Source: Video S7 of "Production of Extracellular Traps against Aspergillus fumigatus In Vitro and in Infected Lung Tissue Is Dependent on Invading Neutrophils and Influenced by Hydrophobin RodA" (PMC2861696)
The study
The authors examine how neutrophils respond to different forms of the fungus A. fumigatus, including the release of extracellular DNA, using human neutrophils in culture and a mouse model of early lung infection.

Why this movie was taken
It is one of several showing neutrophil behaviour in living lung tissue. A Lys-EGFP mouse (EGFP inserted in the lysozyme locus, so neutrophils are green) received swollen A. fumigatus conidia, stained with calcofluor white, into the trachea. About 7 h later (7-10 h in the general method) the lung was filled with agarose, cut with a vibratome and imaged by 2-photon microscopy in PBS at 37°C. Green: neutrophils. Red: DNA stained with Sytox Orange, mainly nuclei of cells cut open by slicing. Blue: lung tissue (second harmonic signal), including alveolar borders; calcofluor-stained fungal elements also appear in the blue channel, as lighter blue. Single panel, fixed focal depth. Printed clock 0 to 18 min, 220 frames (about 5 s apart). Scale bar 20 µm.

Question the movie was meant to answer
Do neutrophils move in the infected lung slice, and if so, where do they go relative to the alveoli?

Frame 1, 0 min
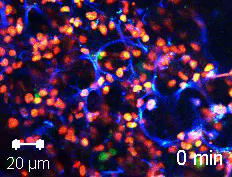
This is a cut slice of living mouse lung, in which thin collagen-rich septa, visible by second harmonic signal, curve around alveoli roughly 25-50 µm across. These airspaces normally hold air but are now filled with agarose. Capillaries run inside the septa, so a neutrophil recruited from blood has only a very thin barrier to cross before it meets inhaled spores. In other work, fungal cell-wall sensing by macrophages and epithelium, together with chemokines and complement fragments, draws neutrophils in within hours. Here swollen conidia, which expose more β-glucan than resting ones, have had about 7 h to do this.

Intact EGFP-positive neutrophils are few in this plane: a pair in the lower tissue, and smaller bodies against septa. The many Sytox-positive nuclei belong mainly to cells whose membranes were opened by the blade, so they show slicing damage rather than infection-induced death or extracellular traps. Some also carry signal in the EGFP channel, which could be dead neutrophils or spectral overlap. Calcofluor-like patches along alveolar walls are probably fungal elements, though single conidia are not resolved.

One frame cannot show motility. The test is whether EGFP-positive cells still crawl, and whether they follow septa, cross them or enter the alveolar spaces.

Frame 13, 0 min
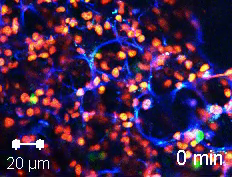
The neutrophils are alive and crawling, including through the depth of the slice. Within about a minute, one EGFP-positive cell enters the focal plane at the septal junction beside the large alveolus, growing from nothing to a rounded body roughly 8 µm across in about 20 s. That is far too fast for new EGFP synthesis. Against the small alveolus's wall, another brightens, then vanishes over a similar time, while the pair in the lower tissue fades. A fourth shifts around a Sytox-positive nucleus. The dead nuclei and septa only drift together and stay in focus, so these changes reflect mainly the neutrophils' own actin-driven movement.

The "smaller bodies" noted earlier were thus probably partial sections of whole cells. The newcomer excludes Sytox, implying an intact membrane. It abuts a bright cluster that may contain fungal elements, but attraction to them is a guess, and no septum crossing is shown.

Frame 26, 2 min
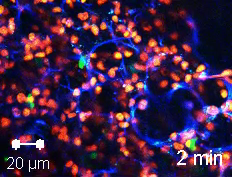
A neutrophil probably crosses the septum between two neighbouring airspaces here. EGFP signal first lies inside the small alveolus's wall beside a Sytox-positive nucleus, spreads faintly along the wall, then reappears overlapping the collagen signal at the septal junction. Within about 20 s it lengthens into a roughly 10 µm cell on the far side, its lower end now clear of the septum. The path, about 10 µm in a little over a minute, fits neutrophil crawling speeds in other tissues. The cell that "vanished" earlier may therefore have thinned into the wall, perhaps squeezing through a pore or slipping over its edge. At one focal depth, a second neutrophil rising from below remains possible.

Beside the large alveolus, the earlier newcomer changes from rounded to elongated and irregular, sliding several micrometres around a dead nucleus rather than settling on the bright cluster, which weakens the idea of strong attraction there. Another stretches past a Sytox-positive nucleus, using gaps between dead cells.

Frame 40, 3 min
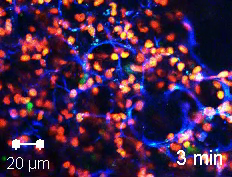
The neutrophil that emerged at the septal junction does not continue into the airspace. It rounds up briefly, then stretches along the collagen-rich wall and slides down over it, ending among Sytox-positive nuclei at the small alveolus's margin. Corrected for tissue drift, it travels roughly 13 µm in just over a minute, a normal interstitial crawling speed. Its EGFP dims as it overlaps the wall, probably because it flattens or leaves the focal plane; slight depth drift of the slice may add to this. It is not seen to come back inside the small alveolus, so the apparent crossing still stands, and the cell now seems guided along the wall's far face.

Beside the large alveolus, the other neutrophil fades while shifting away from the bright cluster, further weakening the case for attraction there. A third gathers its two lobes into one compact body below a dead nucleus, probably retracting its rear by myosin contraction.

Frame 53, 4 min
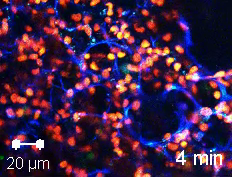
The crawling neutrophils leave the optical plane one after another, so at 4 min almost no bright EGFP-positive cell remains in this section of lung. The cell at the small alveolus's margin goes first, shrinking among the dead nuclei within about 20 s. The compact cell below a dead nucleus stretches again, thins and is nearly lost roughly half a minute later. The one beside the large alveolus spreads past a Sytox-positive nucleus, then disappears.

Their staggered timing, while the nuclei and septa stay sharp and drift together by about 3 µm, points to separate crawling up or down through the tissue rather than the slice sinking or EGFP bleaching. None is seen to become Sytox-positive, so lysis is unlikely. No neutrophil visibly enters an alveolar space.

A diffuse, faint EGFP-channel body beside the septum between the alveoli stays put. It may be an out-of-focus macrophage, since lysozyme reporters also mark these, or autofluorescence.

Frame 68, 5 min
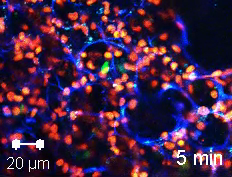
A neutrophil climbs or descends into view beneath the arched wall of an alveolus, supporting the idea that cells leaving the plane are still crawling at other depths. Its EGFP appears as a faint spot among dead nuclei and within about 35 s becomes a bright, rounded body. The cell then stretches to roughly 10 µm. Corrected for tissue drift, it shifts about 5 µm toward the short septum nearby, probably as actin pushes out a front and myosin pulls in the rear.

Its lower end overlaps Sytox signal, but a dead nucleus already lay there, so the neutrophil is more likely passing over or against it than losing membrane integrity. Contact with debris, or uptake of it, cannot be separated here.

This cell lies within the alveolar outline, the best hint so far of an airspace position, although no wall crossing is seen and it could be on wall tissue just below. The diffuse body across the short septum stays put, in contrast with the crawling neutrophil.

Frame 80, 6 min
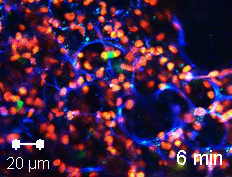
The neutrophil under the arched alveolar wall keeps crawling, turns, and wedges between two dead nuclei at the upper end of the short septum. It first pulls away from the lower dead nucleus, which stays behind Sytox-positive, so the earlier overlap was contact or passage over debris, not loss of membrane integrity or uptake of that nucleus. The cell then runs up beside the septum, meets the upper nucleus, and swings around it within about 20 s. Corrected for tissue drift, it covers about 12 µm in a minute.

Its shape change from elongated to compact suggests that its soft, lobed nucleus and actin cortex let it squeeze through available gaps. The EGFP now lies in line with the septum, so the cell may be rounding its edge; full passage to the other side is not shown.

Among dead nuclei farther away, another neutrophil brightens into a compact body within about 30 s, probably entering from another depth. The diffuse body across the septum moves only with the tissue.

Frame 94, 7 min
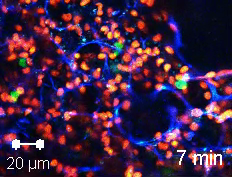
A neutrophil now appears to squeeze through the arched alveolar wall, the clearest sign of septum crossing so far. After passing the upper end of the short septum and sliding over the second dead nucleus, which stays in place, the cell reaches the arch. Within about 15 s its EGFP lies on both sides of the collagen signal, with a dim waist between. By 7 min most of its brightness is on the far side, trailing a narrow rear, about 10 µm from its start after drift correction. Actin probably pushes the front through a gap while myosin squeezes the rear after it. Passing over the wall at another depth could look similar.

On the other side of the large alveolus, next to a second bright cluster about 50 µm from the first, another neutrophil rises into view and fills out to about 10 µm within 35 s. This is a new site, so it says nothing about attraction to the first cluster, and one arrival could be chance. In distant tissue, one neutrophil threads about 8 µm between dead nuclei and another brightens, so motility is widespread.

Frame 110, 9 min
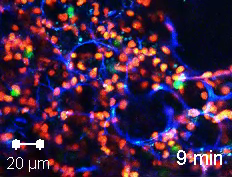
The neutrophil at the arched alveolar wall completes its apparent crossing. Its trailing part shortens within about 10 s, leaving one compact body on the far side, probably as myosin contraction pulls the rear through. This strengthens the case for septum crossing, though slipping over the wall at another depth still fits. The cell then pauses beside a dead nucleus for roughly 50 s, narrows, and fades almost completely by 9 min, while its neighbours stay sharp, so it has probably crawled out of the plane.

The neutrophil beside the bright cluster behaves differently, staying rounded and nearly stationary throughout. Such arrest could reflect adhesion or sampling of fungal material, but neither uptake nor the cluster's identity is shown.

Elsewhere, a neutrophil stretches and threads about 10 µm between dead nuclei. Another brightens within about 20 s near calcofluor-like specks in the upper tissue, and a third appears below the large alveolus, so neutrophils keep exchanging between depths.

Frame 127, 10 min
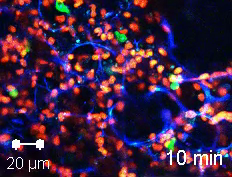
The neutrophil beyond the arched alveolar wall probably dipped only briefly out of the optical plane. Within about 15-30 s an EGFP-positive cell regrows there from a faint trace into a compact body about 8 µm across, although a different neutrophil could be arriving. It stays rounded for roughly half a minute, then pushes out a narrow lobe past a dead nucleus and becomes irregular, probably actin-driven probing for a path.

In the upper tissue, another neutrophil overlaps a Sytox-positive nucleus, stretches to about 13 µm and pulls away, covering around 7 µm after drift correction. The nucleus appears to stay behind, favouring contact over uptake. The cell below the large alveolus brightens and elongates toward the wall, but does not enter the airspace.

By contrast, the neutrophil beside the bright cluster keeps its place and rounded shape. Since others crawl at the same time, its arrest is probably local, through adhesion or confinement, rather than slice-wide failure.

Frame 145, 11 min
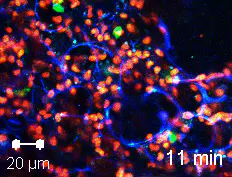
The neutrophil beside the second bright cluster ends its arrest, so its earlier stillness was a pause rather than stable capture. Its EGFP shrinks on one side while appearing on the other side of a neighbouring dead nucleus within about 30 s, then dims to a trace. The cell probably slid over the nucleus and mostly left the plane, which weakens the case for lasting attraction there.

Beyond the arched alveolar wall, the neutrophil rounds up, then moves about 5 µm onto a Sytox-positive nucleus, and its EGFP ends as a ring around that signal. This could be wrapping or the start of engulfing debris. Because the nucleus was already there, and an earlier cell simply moved on from similar contact, overlap is equally likely.

Below the large alveolus, a neutrophil detaches from a dead nucleus, moves about 7 µm and becomes compact against the first bright cluster, where the early newcomer had also stopped. This return to the same spot modestly revives the idea of attraction or easy passage there; the cell stays outside the airspace. The upper-tissue neutrophil now barely travels, lying against dead nuclei. In distant tissue, another stretches thinly between dead nuclei and dims, probably flattening or changing depth.

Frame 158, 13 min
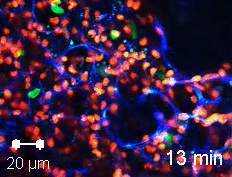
Another neutrophil now appears to cross a septum, and this passage is easier to follow than the one at the arched wall. The thin, dim cell last noted in distant tissue reaches a fine collagen-rich septum, where its EGFP divides into two lobes, one on each side. Within another 15 s or so it gathers into one bright, roughly 10 µm body on the far side, about 13 µm from its start after drift correction. Its earlier dimming was therefore probably flattening before the squeeze, with the bulk of the cell then flowing through a pore, although slipping past at another depth remains possible.

The neutrophil around the Sytox-positive nucleus tightens against it for about a minute, then sits mostly to one side. That favours prolonged contact over completed engulfment.

Below the large alveolus, a neutrophil narrows between the first bright cluster and a dead nucleus and dims without entering the airspace. Another, faint and elongated, rises into view in the upper tissue, while a dim rounded body persists beside the second bright cluster, so that neutrophil may be lingering just out of focus.

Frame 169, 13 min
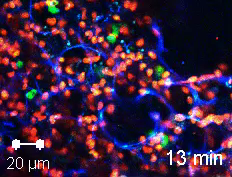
Two neutrophils converge on the same dead nucleus. The faint, elongated cell in the upper tissue crawls about 11 µm past an intervening nucleus after drift correction, brightening within the last 15 s or so as it rises into focus, and stops against the neutrophil already there. In other tissues, neutrophils gather at damage through LTB4 and related paracrine signals (PMC7372224), but one meeting could be chance. The resident's Sytox overlap then shrinks to a small remnant between the cells within about 10 s. The nucleus may have been pushed out of plane or covered; engulfment is not shown.

Beside the second bright cluster, the dim neutrophil brightens and shifts about 4 µm, supporting the idea that it lingered out of focus. Against the first cluster, below the large alveolus, another also returns, and faint EGFP appears on the airspace side of the wall, which could be a second cell or an extension. The neutrophil that crossed the fine septum pauses beside it, while a small one in the same region moves about 8 µm away from dead nuclei.

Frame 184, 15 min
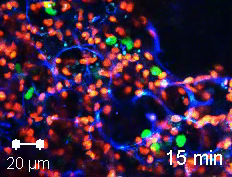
Neutrophils now occupy alveolar spaces, the strongest evidence so far for an airspace position. The faint EGFP on the luminal side of the large alveolus's wall fills out within about 30 s into a compact body roughly 8 µm across, while the tissue-side neutrophil stays separate beyond the dead nuclei, which makes the signal a second cell rather than an extension. Its EGFP first overlaps the wall's collagen signal and then becomes clearer of it, as expected if it emerged from the wall, although rising from another depth fits too. Adhesion to the wall could explain why it holds its place.

In the dark neighbouring airspace, another neutrophil goes from a trace to a bright, rounded, roughly 10 µm cell in about 20-30 s, so it probably climbed in from another depth.

In the upper tissue, the two neutrophils that converged pull about 13 µm apart, one beside calcofluor-like specks, so their meeting was transient and not stable clustering. The Sytox remnant there thins to a cap along the resident's edge but does not vanish, which argues against uptake of the whole nucleus. The neutrophils beside the second bright cluster and beyond the fine septum barely travel.

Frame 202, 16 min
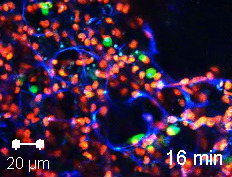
Neutrophils now move along and between alveolar spaces, mostly keeping to surfaces. The luminal neutrophil in the large alveolus flattens to about 14 µm and slides roughly 6 µm along the wall over a dead nucleus, so it was adherent but not fixed. The one in the neighbouring dark airspace crawls about 10 µm onto a dead nucleus near the septa, so its airspace position was also temporary.

The neutrophil that had paused beyond the fine septum moves onward, not back. It reaches the next collagen strand, splits into two lobes on either side for about 20 s, then gathers beyond it, about 8 µm away after drift correction. It probably squeezes through a second gap, so one cell may pass two strands in the same direction. A fainter neighbour stretches across a collagen patch and ends about 12 µm away against a dead nucleus.

In the upper tissue, one neutrophil thins past calcofluor-like specks, leaves them behind and regathers about 19 µm away. Two nearly stationary neutrophils, including the one beside the second bright cluster, instead contain or overlap a calcofluor-like spot. Bound or ingested conidia might explain their arrest, but another upper-tissue neutrophil without a clear spot stays just as still against dead nuclei, and one focal depth cannot show uptake.

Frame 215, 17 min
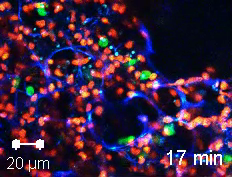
The neutrophil near the calcofluor-like specks treats a dead nucleus as an obstacle or a stop on its way, not a meal. It slides onto the Sytox-positive nucleus, overlaps it for roughly 20-30 s, then backs off on the same side and stretches between neighbouring nuclei, ending about 5 µm from its start after drift correction. The nucleus stays behind, as does a nearby speck, so neither was taken up. Reversal probably means that a new actin front formed elsewhere.

The two neutrophils with calcofluor-like spots still barely travel. The one beside the second bright cluster becomes more angular while keeping its spot, so it is still remodelling its edge in place. Continued co-location is compatible with held conidia as a cause of arrest, but the equally still upper-tissue neutrophil without a clear spot weakens that link, and uptake remains unproven.

The luminal neutrophil in the large alveolus glides another 4-5 µm along the wall without leaving it, supporting adhesion-guided crawling. Its counterpart in the neighbouring airspace only changes shape over its dead nucleus.

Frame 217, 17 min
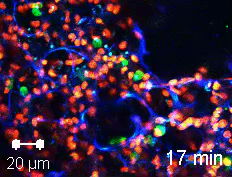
The neutrophils hold their places over this roughly 10 s interval. Most of the visible displacement is the slice sliding about 5 µm, which carries dead nuclei, septa and neutrophils together.

One real change is probably the neutrophil near the calcofluor-like specks, whose stretched body shortens into a compact one about 5 µm across between dead nuclei. Myosin-driven retraction would fit, although part of the cell may have left the plane.

In the airspace beside the large alveolus, the neutrophil loses its angular outline and rounds up over its dead nucleus, shifting at most 2 µm. Its Sytox overlap widens, but the nucleus was already there, so closer contact or a new optical section explains this more simply than engulfment or loss of membrane integrity.

The luminal neutrophil dims without clearly sliding farther along the wall. Nearby septa and nuclei also change in section, so slight depth drift probably contributes. The two neutrophils with calcofluor-like spots remain nearly stationary, again consistent with local arrest but not proof of uptake.

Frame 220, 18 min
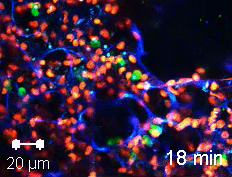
The neutrophils stay alive but travel little in these last 15 s or so. In the airspace beside the large alveolus, the neutrophil's EGFP spreads over the top of its dead nucleus, forming a cap on more than one side. This probably reflects the cell's edge spreading over debris; engulfment remains unproven, since nucleus and cell still only share a focal plane.

In the tissue beside the large alveolus's wall, another neutrophil brightens steadily, probably rising into focus, while the luminal cell inside dims without clearly leaving the wall. These opposite changes argue against bleaching, although slight depth drift may contribute. The nearly stationary neutrophils stay put.

Taken together, neutrophils in this slice crawl among dead nuclei, along septa and on alveolar surfaces, with probable septum crossings in three cells, one of which passed two strands in succession. They patrol tissue and airspaces with pauses, rather than streaming one way into alveoli. Fungal contact may hold some, but uptake was never resolved.

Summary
In this slice of infected lung, EGFP-positive neutrophils crawl among blade-killed, Sytox-positive nuclei and along collagen-rich septa, probably using actin to push forward and myosin to retract. Few lie in the plane at 0 min. By 2-3 min one has probably crossed a septal junction and stretches along the wall at about 10 µm per minute, and by 4 min almost all have left the plane one by one. From 5 to 9 min a neutrophil passes around dead nuclei, apparently squeezes through the arched alveolar wall and then fades from view. Another seems to cross a fine septum by 13 min, pauses, and passes the next strand in the same direction at 15-16 min. At 15 min neutrophils lie inside the large alveolus and its neighbouring airspace; the first then slides along the wall. Pauses alternate with crawling, and some cells hardly travel for minutes. No neutrophil clearly lyses, releases DNA or takes up fungus. Their continued shape changes show that they remain responsive.

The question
Partly. The first half is answered clearly: neutrophils move in the infected slice, since they change shape and neighbours while dead nuclei and septa drift together (compare 0, 4, 10 and 15 min). Where they go is less certain. They use septa, spaces between dead cells and alveolar surfaces. Probable wall crossings (about 1-2, 7-8, 12-13 and 15-16 min, the last two by the same cell) and luminal positions (15-18 min) suggest exchange between alveoli. At one focal depth, slipping past a wall's edge could look the same. The luminal cell first overlapped the wall's collagen signal, but whether it came through the wall or from another depth is open. No common direction toward airspaces or fungal elements emerges.

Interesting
1. In the tissue that stays in view throughout, about seven bright neutrophils lie in the plane by 15-18 min, against about one at the start and almost none at 4 min. They could be gathering at damage or fungus, but nuclei slowly change section and new calcofluor-like specks come into focus inside the arched alveolus, so depth drift is a strong alternative. Confidence in recruitment: low. Test: time-lapse z-stacks of infected and uninfected slices, with LTB4 receptor blockade.

2. Two neutrophils with calcofluor-like spots barely travel in the last three minutes or so while others crawl. Holding conidia may arrest them. Yet a third, in the upper tissue against dead nuclei, stays within a few micrometres for about 7 min without a clear spot, and the authors describe neutrophils that migrate while carrying conidia in another movie (Video S5). Confidence: low for conidia as the cause of arrest, low for uptake. Test: fluorescent conidia in 3D, with β-glucan-coated beads and blockade of dectin-1 or CR3.

3. A diffuse body beside the short septum, seen from 4 to 18 min, stays put and carries both EGFP-channel and calcofluor-like signal. It could be an alveolar macrophage holding conidia, or autofluorescence; small specks also show up in the EGFP channel in the authors' wild-type lung (Video S9), where no reporter is present. Confidence: low. Test: SiglecF or CD11c labelling, spectral imaging and non-reporter controls.

